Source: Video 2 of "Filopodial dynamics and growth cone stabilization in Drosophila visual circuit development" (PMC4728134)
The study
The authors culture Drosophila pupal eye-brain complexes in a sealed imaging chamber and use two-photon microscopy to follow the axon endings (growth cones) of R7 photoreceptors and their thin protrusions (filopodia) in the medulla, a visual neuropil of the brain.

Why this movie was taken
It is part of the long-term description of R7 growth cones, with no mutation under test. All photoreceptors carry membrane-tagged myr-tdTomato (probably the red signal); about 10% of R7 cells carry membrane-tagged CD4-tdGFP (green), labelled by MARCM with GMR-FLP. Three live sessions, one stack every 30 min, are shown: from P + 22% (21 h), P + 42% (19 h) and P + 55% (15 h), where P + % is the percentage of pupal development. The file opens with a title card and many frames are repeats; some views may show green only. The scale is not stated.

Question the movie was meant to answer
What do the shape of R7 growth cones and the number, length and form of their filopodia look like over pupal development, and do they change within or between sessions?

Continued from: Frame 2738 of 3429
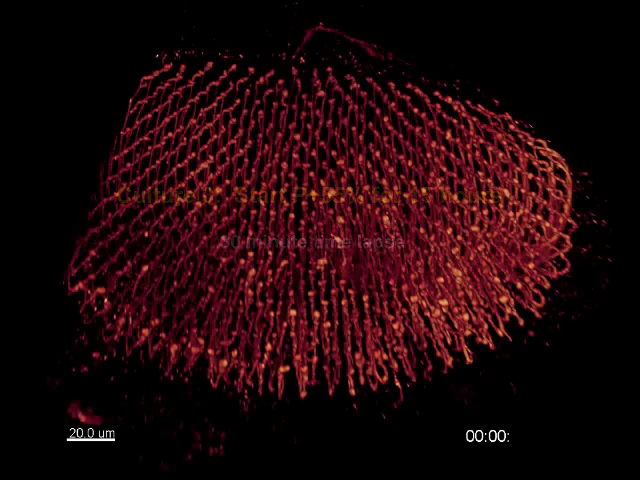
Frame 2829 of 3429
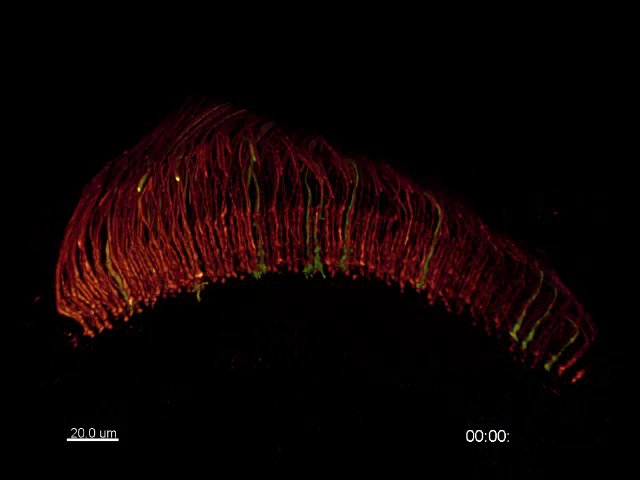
The R7 and R8 axons have not developed further: the clock still reads zero near P + 55%, while the medulla is turned to a side view and cut to a thinner slab. The fibres run along the surface, bend inward and descend in parallel to one smooth, curved inner row, which supports reading the earlier hairpins as axons turning into the neuropil.

CD4-tdGFP, hidden until now, picks out roughly ten axons, most ending at this row as expected for R7, so layer position is well established in this brain too. The outer edge of the brighter, beaded myr-tdTomato band lies about 20-25 µm above; if it marks R8's temporary layer, the gap is at least as deep as in the second culture.

R7 endings still differ: some are slender, while a central group is lumpy with short projections, and one labelled process extends several micrometres past the row, perhaps a filopodium or an obliquely placed terminal. The lumps could include bulb-tipped filopodia, but the predicted bulbs remain unresolved.

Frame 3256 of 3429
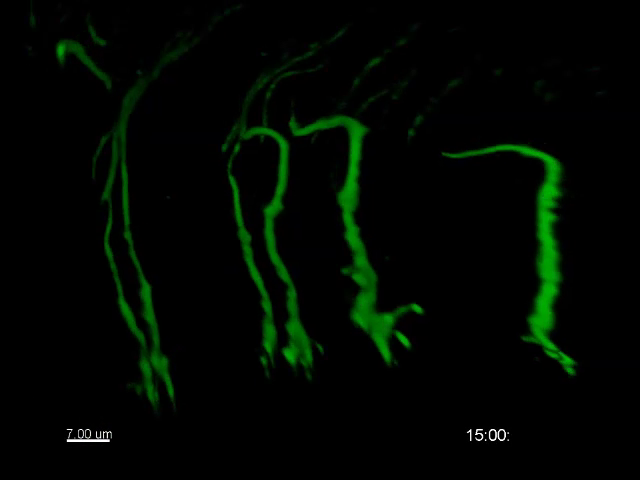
R7 terminals begin a second wave of filopodia after their layer is set. At time zero the R8-R7 gap is about 21 µm and captioned as complete at P + 55%. CD4-tdGFP terminals already carry a few late filopodia, with and without bulbous tips. Bulbs at the start, in R7 cells that matured longer in the pupa, support a normal developmental step rather than a culture artefact.

Growth is uneven, and the first processes do not all last. A side spur on one shaft is gone within half an hour; a bead still shows at 2 h, but by 3.5 h the starting bulbs are no longer distinct, and at 7.5 h most endings are slim with short projections. From about 9-10 h longer ones form. By 15 h one thick terminal has processes up to about 6 µm long, some with swollen ends, and a once-blunt neighbour extends a frayed tip about 8 µm long. Local actin assembly probably drives this, perhaps probing for synaptic partners, but with partners and synapses unlabelled, contact and persistence are unproven.

The process seen earlier beyond the R7 row is a whole branched terminal with an unbulbed filopodium.

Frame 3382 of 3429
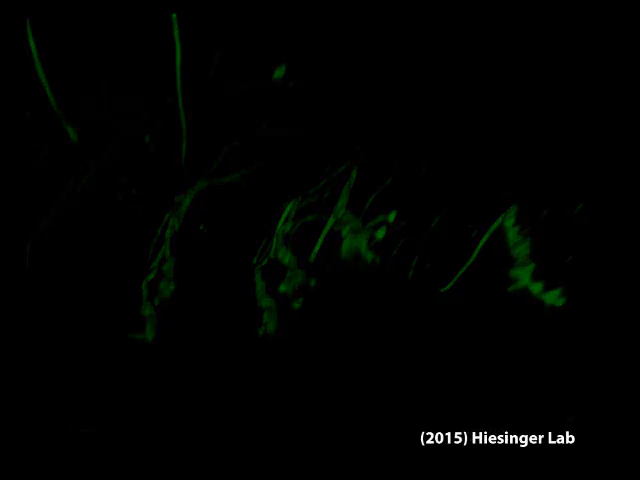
The R7 terminals did not change: the last culture is held at 15 h, probably near P + 70% at about 1% per hour, then turned and faded out. The foreshortened axons and falling CD4-tdGFP signal are therefore not retraction or marker loss.

The authors' arrowheads pick out three sites, two on the thick terminal and one on a thinner neighbour, probably bulb-tipped filopodia. Seen nearly along the axons, the thick terminal's two swollen tips, about 2-3 µm long, still stand apart from its body, so they are genuine side protrusions rather than overlap. The frayed tip of the other thick terminal is unmarked, so late filopodia with and without bulbs coexist among neighbouring R7 cells.

Across the three brains, R7 endings spread and bristle early, compact unevenly between cells around P + 40-50%, then grow fewer, partly bulb-tipped processes while keeping their layer. That fits a switch from exploration to partner contact, probably preceding synapses, though neither partners nor synapses are labelled.

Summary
R7 axons end in one medulla layer, where each growth cone uses filopodia to sample nearby membranes. In the first culture (from P + 22%), R7 and R8 endings already form two tiers about 7 µm apart. The gap grows to about 11 µm by 21.5 h, without R7 visibly leaving its row, probably as unlabelled processes fill in and axons lengthen. CD4-tdGFP cones are broad and star-shaped at 5.5-6.5 h and still spiky at 10.5 h; one reaches out about 8 µm at 15-17 h, then compacts to a knob by 21 h.

In the second (from P + 42%), bristling cones lose most filopodia over the first hours, with brief re-extensions, and are mostly smooth and columnar by 8 h. Short processes return from 8.5 h, beads show at 10.5-11.5 h, and two terminals carry bulb-tipped filopodia from 13 to 19.5 h. In the third (from P + 55%), some terminals have late filopodia at time zero that do not all last, and from about 10 to 15 h a few grow long or bulb-tipped ones. R7 probably switches from actin-driven searching to partner contact, although synapses are unlabelled.

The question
The movie answers partly: form is clear, numbers are not. R7 cones change within sessions, from spread with many short, slender filopodia (frame 1128) to compact with few (1471). The second culture repeats this loss unevenly and adds columnar shape and bulbs (1926, 2458, 2626). In the third, terminals already carry bulbs and some later extend filopodia about 6-8 µm long (3256, 3382).

The overall sequence agrees across sessions, but each is a different brain, and neighbouring cells differ in timing. Few cones are followed closely, nothing is counted, and 30-min stacks miss short-lived filopodia, so lifetimes and average number or length remain open.

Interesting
1. Bulb-tipped filopodia persist on the same side of two terminals from 13 to 19.5 h, while bulb-free spikes beside them come and go. They may be held by synaptic partners; later work treats bulb-tipped R7 filopodia as synapse-forming and finds only one or two per terminal at a time [PMC7067798]. Persistence is fairly sure, though the same bulb could have been replaced between stacks, and early bulbs in the third culture did not last; the cause is a guess. Image every minute with a presynaptic marker such as Brp and labelled candidate partners, then remove adhesion proteins in single R7 cells.

2. The R8-R7 gap deepens while R7 stays in its row, so ingrowing neuropil may stretch the axons; other work also favours passive R7 displacement [PMC4846375]. The deepening is well supported, the mechanism is not. The first culture's 11 µm at its labelled P + 50% falls short of about 18 µm near P + 42% in the second. A companion brain cultured from P + 24% also reached only about 14 µm in 19 h, against about 16 µm in one started at P + 40%. Culture may slow expansion, or the stage labels may run ahead. Label or ablate lamina neurons, and compare with freshly fixed brains.

3. Neighbouring cones compact at different times, and some put out processes again, perhaps reflecting axon age or local contacts. The variation is clear; the cause is uncertain, since marker level and viewing angle also vary. Map compaction against column position, using a marker of arrival time.

